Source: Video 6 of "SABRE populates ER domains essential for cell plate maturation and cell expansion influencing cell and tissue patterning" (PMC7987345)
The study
The authors delete or fluorescently tag the single SABRE gene of the moss Physcomitrium patens to ask where the protein is in living cells and what it does in cell growth and division.

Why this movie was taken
It is part of the description of where SABRE is at the cell cortex. Living moss cells, from 6-8-day-old plants regenerated from protoplasts, were filmed by variable angle epifluorescence microscopy, which shows a thin layer near the cell surface; both colours were captured simultaneously. Green is SABRE tagged with three mNeonGreens at its own gene: top row, normal promoter (SAB-3mNG); bottom row, strong maize ubiquitin promoter (OE:SAB-3mNG), used because the normal signal is weak. Magenta is a different marker in each column: left, ER lumen (ER-mCherry, mCherry-KDEL); middle, actin (LA-mRuby, Lifeact-mRuby); right, microtubules (mCherry-Tub, mCherry-tubulin). Each of the six panels is a separate recording. One frame every 120 ms; the printed clock runs from 0 to 35 s. Scale bar 2 µm.

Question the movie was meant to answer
Where is the SABRE signal at the cortex relative to each of the three markers, and how does it behave over time?

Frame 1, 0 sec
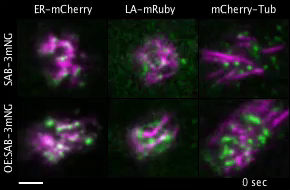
At the cortex of a moss cell, a thin layer of cytoplasm just under the plasma membrane holds the ER network, actin filaments and microtubules packed within a micrometre or so. In plants generally, cortical ER tubules are anchored at some points and remodelled at others, largely by actin and myosin, while microtubules form a straighter, slower-changing array. SABRE is a very large conserved protein; its relatives in other organisms are thought to be bridge-like lipid carriers at ER–membrane contacts, so an ER link is plausible, but here it has to be tested. The test is which partner SABRE overlaps, and whether the two then move together.

At the start, SABRE expressed from its own promoter sits in small, discrete puncta rather than a continuous coat. Many lie on or at the edge of ER patches. Others touch the actin meshwork, with a few outside it, and among the microtubules most dots lie beside or between the straight polymers rather than coating them. Overexpression gives brighter, larger spots and short bars, some running along the ER; that elongation may reflect excess protein. In so crowded a layer, overlap in one frame could be chance, so shared movement will be the stronger evidence.

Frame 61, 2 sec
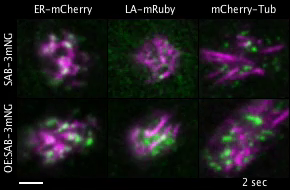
SABRE puncta turn over or shift within about two seconds, while the microtubules around them hardly change. In the own-promoter cell, the tubulin bundle and its oblique neighbours keep their positions, but the row of SABRE dots beside the bundle gives way to a different arrangement lower down among the oblique polymers. Microtubules are therefore unlikely to be a fixed track or scaffold for these dots.

Some SABRE sites last longer. One spot stays at the edge of the actin meshwork throughout while nearby actin filaments rearrange. Another, outside the meshwork, holds its place for over a second and then is gone, so a dot can stay put without visible actin; it may have disassembled or merely left the thin imaged layer.

The ER also remodels, and many SABRE spots remain on or beside it. In the overexpressor, the bar along the ER changes shape and breaks up as the ER rearranges, which fits association but does not yet prove shared movement. The brightest overexpressed spot sits at the distal end of the ER patch, where ER signal is weak, and holds there for the whole interval, so strong SABRE does not need much visible ER; excess protein may favour such accumulations.

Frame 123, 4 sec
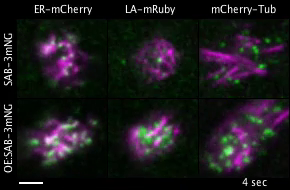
Many SABRE sites form and vanish within a second or two without following nearby cytoskeletal filaments, but a few last longer. In the own-promoter actin cell, the spot at the meshwork edge, present since the start, outlasts the short, bright actin bundle beside it by most of a second and is lost soon after 4 s. A new punctum then appears inside the meshwork and another outside it. Continuous contact with that bundle was therefore not needed to hold the spot, although finer actin at the meshwork rim still touched it and could have helped.

The main tubulin bundles again hold their places while SABRE dots rearrange around them, strengthening the case against microtubules as a fixed scaffold. In the overexpressor, SABRE gathers into a lasting cluster beside a stable actin cable, and another grows among the microtubules; excess protein may favour such clustering.

SABRE keeps company with the ER most consistently: dots sit along the curved ER strand of the own-promoter cell, and in the overexpressor they remain on or beside the ER as it reshapes. ER-linked sites that assemble and disperse, or move in and out of the imaged layer, could explain this.

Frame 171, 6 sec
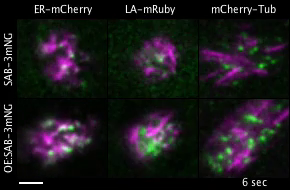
SABRE sites turn over on ER that itself lasts longer, so SABRE seems to occupy changing spots on the ER rather than coat it. In the own-promoter cell, the curved ER strand keeps its broad outline while SABRE largely leaves its upper-left end and remains in dots along the other limb. In the overexpressor, an outlying SABRE spot fades although faint ER stays there, while a SABRE bar consolidates along another ER stretch.

Lifetimes vary. A punctum within the own-promoter actin meshwork holds almost the same place for nearly the whole interval, briefly with a neighbour, while the filaments around it reorganise into wider gaps and a curved edge bundle. That suggests local anchoring, though fine actin might contribute. In the overexpressor, SABRE redistributes beside an actin cable that barely changes.

The main microtubules again persist as dots reshuffle. One dot appears at a bundle, then lies beside it, so contact can be brief. The large overexpressed cluster shrinks, so even excess SABRE disperses or leaves the imaged layer.

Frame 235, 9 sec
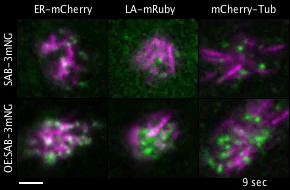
SABRE and the ER now change together. In the overexpressor, ER at one end of the patch draws back to leave an opening by about 8 s, and SABRE clears from its centre at the same time, so that beads line the rim. The opening stays through 9 s as parts of its rim thin, with beads along the strands. SABRE probably sits on, or is tethered to, that ER. In the own-promoter cell, overlap persists on the central ER, but a few dots beside it have little visible ER, so some may lie on ER too thin or deep to detect.

Several sites last longer than the fast-turning majority: near the own-promoter microtubules, two dots remain close to their positions for about 2–3 s while neighbours disappear. The microtubule array itself is also slowly changing there, as the thick bundle begins to dim and an oblique neighbour brightens. The overexpressed bar among microtubules splits into separate dots. In the own-promoter actin cell, an edge spot comes and goes and a punctum sits in a small gap in the meshwork, again without following filaments.

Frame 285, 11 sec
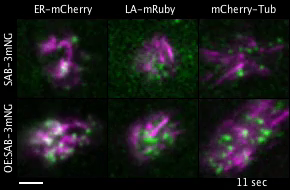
SABRE stays with the ER around a persisting opening, while lasting SABRE sites show no consistent link to the cytoskeleton. In the overexpressor, the opening that appeared near 8 s widens under an arc of ER. SABRE beads lie along the strands and at the far end of the arc, leaving the gap largely empty, and the overlap with ER on the opposite side becomes denser. This is the same ER mesh seen earlier, so it shows that the association lasts rather than giving a second, independent test of it. In the own-promoter cell, the ER settles into a thin hook; a SABRE spot holds at its outer bend for over a second and overlap persists on the lower ER, while several outlying dots fade.

One dot brightens beside an own-promoter microtubule and stays there for over a second, whereas another disappears and small dots form a new row nearby. Microtubules may therefore neighbour a stable site without setting its lifetime. In the own-promoter actin cell, the lower meshwork thins yet puncta appear there; dense actin is probably not required. Overexpressed SABRE keeps reshuffling beside a persistent actin cable.

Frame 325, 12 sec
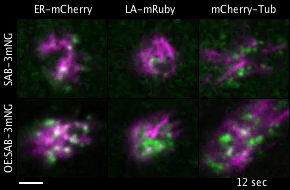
SABRE concentrates into separate sites on ER that persists. In the overexpressor, the same ER opening remains while its rim shifts and becomes more rounded by about 13 s, with SABRE beads around the rim and little in the middle. Across the rest of that patch, the broad overlap at 11 s gives way to discrete beads while the ER remains, so even excess SABRE does not coat it uniformly. In the own-promoter cell, a spot persists at the hook's bend, and another appears on the adjoining limb.

A gap opens in the own-promoter actin meshwork, and SABRE appears along its inner edge as a short-lived elongated spot, a punctum and finally a curved line. Actin could be shaping the ER there, or both may border the same structure, but ER is unlabelled in this cell. Overexpressed SABRE shifts from beside the persistent actin cable to below its base.

The own-promoter microtubule array has been remodelled: the thick bundle of the first seconds has lost over a third of its signal, by thinning or leaving the imaged layer, while an oblique neighbour is now the brightest polymer. Microtubules are thus slow to change rather than fixed. A dot holds beside one of them, and a large overexpressed cluster persists, while other dots reshuffle.

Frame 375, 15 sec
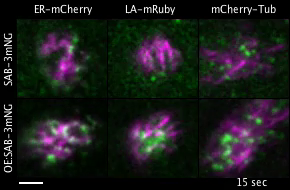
SABRE again redistributes over ER that outlasts its individual sites. In the own-promoter cell, the ER hook keeps its outline for the whole interval, yet SABRE overlap on the lower ER holds for about a second and then weakens, leaving SABRE mainly along the outer bend by 15 s. In the overexpressor, the rim of the ER opening dims on its outer side near 14 s and fills in again by 15 s, with SABRE beads rearranged along it. The mesh itself never closes, so SABRE is exchanging places on a lasting ER structure; this supports ER tethering, though SABRE need not shape the ER.

Actin shows a mixed relation with SABRE. In the own-promoter cell, the gap gives way to roughly parallel bundles, and the curved SABRE line at its edge is gone within a second. A brief SABRE streak then lies along one of these bundles for a few tenths of a second, and a punctum later appears outside the meshwork. Excess SABRE regroups below the overexpressor's cable, which shortens but persists.

The oblique own-promoter microtubule persists while the dot beside it is lost and a small cluster forms away from it. The large overexpressed cluster survives but changes shape.

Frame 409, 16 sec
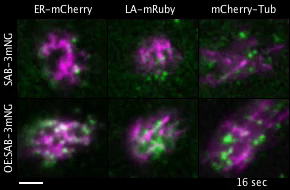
SABRE keeps moving between sites on a persistent ER, and in the overexpressor it now briefly lines up with actin. In the own-promoter cell, the ER hook curls toward a ring while SABRE fades at its outer bend, where it had stayed for about six seconds, and builds a spot on the lower limb that lasts more than half a second. The overexpressor's ER ring stays closed around its opening, with SABRE gathering along the outer side of the rim.

Beside the overexpressor's actin cable, the SABRE mass below it gives way to streaks parallel to the cable, one lying alongside it by 16 s. This qualifies the apparent independence from actin: SABRE-bearing ER may be running along actin, though ER is unlabelled here. In the own-promoter actin cell, a punctum outside the meshwork lasts about a second, gains a neighbour and gives way to scattered dots, while another appears inside.

The remaining own-promoter microtubules hold their places as dots regroup; the large overexpressed cluster endures.

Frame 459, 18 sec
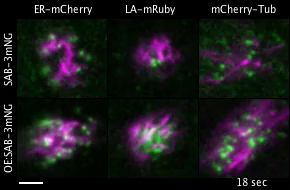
SABRE's company with actin becomes more sustained in the overexpressor, though not in the own-promoter cell. The streak beside the overexpressor's main cable is gone within a fraction of a second, but SABRE then overlaps a neighbouring actin bundle for about a second, and the overlap is strong at 18 s. ER running along actin could explain this, as could crowding by excess protein. In the own-promoter cell, the dots outside the meshwork disperse quickly, while a punctum at its lower edge holds for over a second and ends as a small group, even as the actin above reorganises around an open gap. Local anchoring still fits best.

The own-promoter ER opens from a near-ring back to a hook; SABRE fades from its lower limb and appears mostly at or just outside its margins. Overexpressed SABRE likewise lies along ER edges.

Among persistent overexpressor microtubules, the long-lived SABRE cluster finally shrinks and breaks into smaller dots, so even these accumulations are reversible.

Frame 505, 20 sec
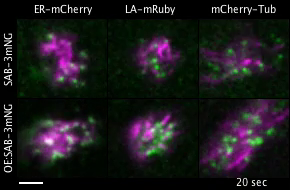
Overexpressed SABRE leaves the actin bundle it matched at 18 s, so that alignment was temporary. The overlap weakens over about a second, and by 20 s SABRE sits mostly as beads between and beside the bundles, toward the far flank, while the short thick cable stays put. SABRE is therefore probably not bound stably along actin; passing ER could explain the brief match, but ER is unlabelled here. In the own-promoter cell, the small group at the meshwork's lower edge lasts about a second, then gives way to a short chain of puncta reaching into sparser actin.

SABRE returns to the lower limb of the own-promoter ER, where several dots appear by 19 s and some remain at 20 s. In the overexpressor, the ER opening persists; its outer side is faint at 18–19 s but carries SABRE beads even then, and the ER there becomes clearer by 20 s, as if SABRE marked strands too thin to show well.

The oblique own-promoter microtubule segment loses more than half its visible length, from about 1.7 to 0.7 µm, by shortening or leaving the imaged layer. Nearby SABRE dots reshuffle without following its end, whereas some overexpressed clusters persist for over a second.

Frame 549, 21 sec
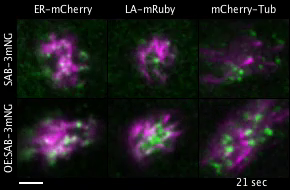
SABRE clusters gather and disperse in under a second, even in excess, while the larger structures around them last longer. Among the overexpressor's persistent microtubules, separate dots merge into a curved bar, condense into one compact mass, then stretch out and resolve into two spots. Overexpressed SABRE in the actin cell likewise collects from beads into a dense mass between the bundles, briefly lengthens parallel to them and spreads into a branched pattern, while the short thick cable stays. Actin bundles may confine or orient the SABRE-bearing structure, probably ER, without holding SABRE directly.

The overexpressor's ER opening carries beads around its rim for most of a second, then the outer side of the rim fades, leaving SABRE on the remaining strands, which again supports ER tethering. In the own-promoter cell, a compact punctum brightens for about half a second near 21 s at the end of a short extension of the lower ER, then spreads into a faint streak, while a spot farther up, with little visible ER, holds.

The own-promoter chain in sparse actin disappears, while puncta recur near the central actin gap, possibly a favoured site. Own-promoter dots regroup near the persistent short microtubule segment.

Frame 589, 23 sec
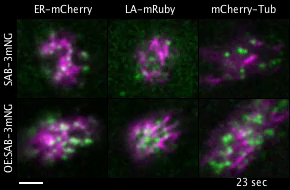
SABRE condenses on ER extensions and then holds there for a time, which fits tethering at local ER sites. In the own-promoter cell, a faint SABRE streak along a thin ER finger gathers again into one compact punctum at or just beyond its tip, where a punctum had stood near 21 s; it lasts about a second and starts to dim at the end. A neighbouring spot holds throughout with little visible ER, while a lower one fades. In the overexpressor, SABRE on the lower side of the ER opening builds into a row of beads that persists as the gap stays open, so the rim can stay loaded for about a second.

In the own-promoter actin cell, SABRE lingers in the central gap as a dot, becomes a short line across it, then fades; this supports a favoured site. New puncta appear at and outside the meshwork edge. The overexpressor's dense mass disperses into beads between the actin bundles.

The short bright own-promoter microtubule segment, all that is clear of the oblique polymer, persists while the cluster below it dwindles and a new pair forms above it.

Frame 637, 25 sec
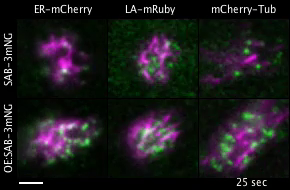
SABRE sites on the ER keep redistributing, and in the overexpressor the ER opening stays SABRE-loaded throughout this interval. As its gap persists, the row of beads on its lower side gives way to a curved line around the far end by about 24 s, then to separate beads at 25 s, so SABRE rearranges along the rim while the ER mesh endures. In the own-promoter cell, a thin ER extension reaches toward the tip punctum, which drops to about half its brightness at the start of the interval and stays weak, although the ER finger remains. Faint ER also becomes visible around the neighbouring spot as it fades, supporting the idea that ER-poor dots can sit on thin ER. A new spot forms on the lower ER by 25 s.

In the own-promoter actin cell, the meshwork frames an elongated gap where SABRE recurs as dots and a brief streak, again a favoured site. Excess SABRE condenses between actin bundles, then spreads.

Own-promoter dots reshuffle around the same short microtubule segment, while overexpressed clusters among microtubules rearrange into curved groups of beads, perhaps following unlabelled ER.

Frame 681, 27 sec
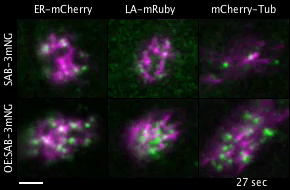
SABRE holds for longer at the ends of ER extensions while its sites elsewhere keep turning over, which fits local tethering. In the own-promoter cell, the weakened punctum at the tip of the thin ER finger brightens again and stays to 27 s, so the site can be reloaded. The spot on the lower ER lasts about a second and then fades, as overlap builds at the outer end of the hook. In the overexpressor, two beads near the far end of the ER opening, one on each side, barely move, while the row along the lower side condenses into fewer, rounder beads.

A SABRE dot now reaches the short own-promoter microtubule segment and overlaps it for more than a second, longer than most earlier contacts. Most other dots have gone, so this may be a chance neighbour rather than binding.

In the own-promoter actin cell, SABRE leaves the central gap and filaments briefly cross it. The gap then reopens, ringed by actin, and a punctum returns at its inner edge for a few tenths of a second near 27 s, while another holds on the lower rim throughout. The favoured site is therefore used intermittently. Overexpressed SABRE again masses among actin bundles, while its curved groups near microtubules separate into dots.

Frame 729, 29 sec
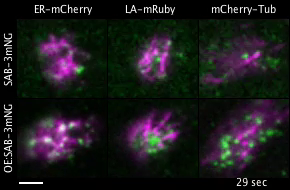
SABRE returns to a previously emptied site in the own-promoter actin cell, so that site can be reloaded. A punctum appears inside the actin-ringed gap at about 28 s, gives way to a diffuse curved signal along the gap's inner side, and is replaced by a punctum at its upper edge that remains at 29 s. A spot on the lower rim lasts most of the interval. Actin may frame a SABRE-bearing structure, probably ER, without holding it.

On the own-promoter ER, overlap at the hook's outer end fades while the punctum on the opposite edge is joined by a second dot on the same extension and stays bright, again fitting local tethering. The overexpressor's ER opening keeps its beads until about 28 s; then its outer rim weakens, leaving SABRE in spots on the remaining ER.

SABRE meets the short own-promoter microtubule segment again and again. The overlapping dot is gone by about 27.5 s, but SABRE is back on the segment within a few tenths of a second, and sits at its far end from about 28.4 s to 29 s. A short row also forms beyond it and a dot alongside. Repeated contact is harder to dismiss as chance than one touch, but a SABRE site on neighbouring ER would look the same. Excess SABRE forms a ring of beads that condenses among persistent microtubules, and masses again between actin bundles.

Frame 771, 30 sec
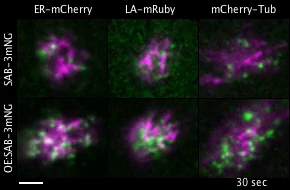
SABRE's most lasting own-promoter ER site wavers while another fills. The punctum at the edge of the lower ER, bright until about 30.4 s, drops to roughly half by the end of the interval, while a spot on the upper limb is joined by signal at its outer end. The hook itself survives. Nothing is seen travelling between the two, so separate sites losing and gaining SABRE explain this better than transport along the ER. In the overexpressor, the ER opening is again clearly rimmed by SABRE beads, with denser signal at the far end.

Among the overexpressor's microtubules, a large round SABRE cluster builds within about half a second, away from the main bundle, as the older ring of beads disperses. That is too fast for new synthesis, so existing protein probably gathers there or enters the imaged layer. Another spot overlaps the bundle through much of the interval, perhaps by crowding. The own-promoter microtubule segment persists as its adjacent dots vanish and another holds below it.

Overexpressed SABRE between actin bundles spreads from a dense mass into a branched pattern. In the own-promoter gap, the punctum at the upper edge spreads, then a dot is back inside by 30.2 s and fades over the next half second, while a short line remains at the lower rim.

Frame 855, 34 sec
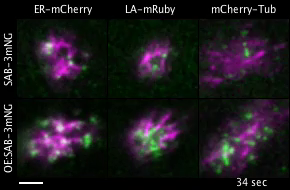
SABRE keeps reusing the same local site on the ER. In the own-promoter cell, the punctum at the tip of the lower ER extension recovers from its brief dip by 31 s and persists, dimming, to 34 s. SABRE also comes and goes where the hook's limbs join, while overlap strengthens at the upper limb's outer end. In the overexpressor, the outer rim of the ER opening fades, leaving two prongs around the same gap. Beads line the lower prong by 32 s, then SABRE condenses at its outer end, where a bright spot also stood at the start of the movie; this again fits a fixed site at an ER tip.

Own-promoter actin closes into a ring with a SABRE punctum back inside the gap and another on its rim, so this site is reloaded too. Excess SABRE regroups between the actin bundles.

Near the own-promoter microtubule segment, now about 1.5 µm long again, one dot holds for nearly two seconds, then is lost. Others touch the segment near 31.5 and 33.5 s, and a row then forms across rather than along it, weakening any idea of microtubule tracks. The large overexpressed cluster shrinks away within about a second, returns more weakly at the same place near 33 s, and another builds elsewhere.

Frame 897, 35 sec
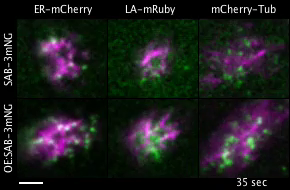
SABRE keeps redistributing over a longer-lived ER to the end of the movie. In the own-promoter cell, overlap at the upper limb's outer end weakens and returns within about a second, so that site is reloaded. The punctum at the tip of the lower ER extension brightens once more near 34.5 s and then dims, but persists. In the overexpressor, the SABRE condensed at the prong's outer end splits into a row of small beads at or just beyond visible ER, perhaps on ER too thin to detect.

The own-promoter actin ring outlasts the puncta in its gap and on its rim; SABRE then appears below it, though the fluctuating background makes faint dots uncertain. A streak of excess SABRE briefly parallels an actin cable. The own-promoter microtubule segment persists while dots regroup around it, including a short SABRE bar against it near 35 s.

Overall, this movie best supports SABRE as transient, reusable cortical sites tied to the ER, with a weaker association with actin in the own-promoter cell and little with microtubules. Overlap cannot show what tethers SABRE, or its function.

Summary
At the moss cell cortex, the ER, actin and microtubules share a thin layer, and SABRE occupies small, transient sites within it. At 0 s, own-promoter SABRE forms discrete puncta, many on or beside ER; overexpression gives brighter spots and bars. Much of the own-promoter pattern changes within about a second, but some sites last far longer: about 6 s at the ER hook's bend (10–16 s), and nearly 10 s for a dot with little visible ER (18–28 s). The ER hook keeps its outline throughout as SABRE shifts between its bend, limbs and tips. A punctum at one ER tip comes and goes (21, 23, 26–30, 31–35 s). In the overexpressor, one ER opening forms near 8 s and persists at the same place to the end; SABRE leaves its centre as it opens and then sits in changing beads along its rim. Microtubules change more slowly than SABRE but are not fixed: the thick own-promoter bundle dims by over a third by about 10 s, and an oblique one shortens near 19 s. SABRE is probably tethered locally to ER, but sites may also move in and out of the imaged layer.

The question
Largely answered for location. SABRE lies in dynamic puncta most consistently on or beside ER, without coating it. At fine scale, the SABRE pattern correlates with ER at about 0.46 (own promoter) and 0.62 (overexpressed). It correlates with actin at about 0.26 and 0.1, and with microtubules at about 0.1 and 0.15–0.2; displacing one pattern by about 0.6 µm brings the averages to zero or slightly below. Crowding alone therefore does not explain the ER overlap, while the own-promoter cell also has a weaker link with actin. Shared movement is less well shown: the clearest case is the opening of the ER mesh (7–8 s), and mostly SABRE turns over on ER that stays. Contacts with actin (14, 18 s) and microtubules (26–29, 31–35 s) are temporary, though they recur. With one cell per panel, and colour mixing from video compression possible, the values are only a guide. The movie shows neither direct binding nor function, and overexpression may exaggerate clustering.

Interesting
First, SABRE returns to the same places: an own-promoter ER tip (21–35 s), the distal ER end in the overexpressor (0–3, 22–27, 32–35 s) and an actin-framed gap (21–34 s). In the ER cells, SABRE patterns 10–24 s apart still resemble each other more than displaced ones do, although a persistent ER would itself produce some of this. These could be fixed ER–plasma membrane contacts that reload; the human relative BLTP2 localises to such contacts (PMC12406788). Confidence is moderate for recurrence, low for contacts; image SABRE with ER and a contact-site marker.

Second, SABRE beads line the rim of a long-lived ER opening in the overexpressor (8–30 s) and gather at ER tips. SABRE might favour tubule edges or ends, or help stabilise them. Confidence is moderate for the pattern, low for a role, because it is one opening in one cell; measure ER mesh and tip lifetimes in the deletion mutant, and repeat with own-promoter SABRE.

Third, overexpressed SABRE clusters gather and disperse within about a second (21, 30 s), and masses recur between actin bundles. Actin might confine SABRE-bearing ER, which could also explain the weak own-promoter actin link. Confidence is low, because ER is unlabelled there; use three-colour imaging and depolymerise actin with latrunculin B, with photobleaching to test exchange.

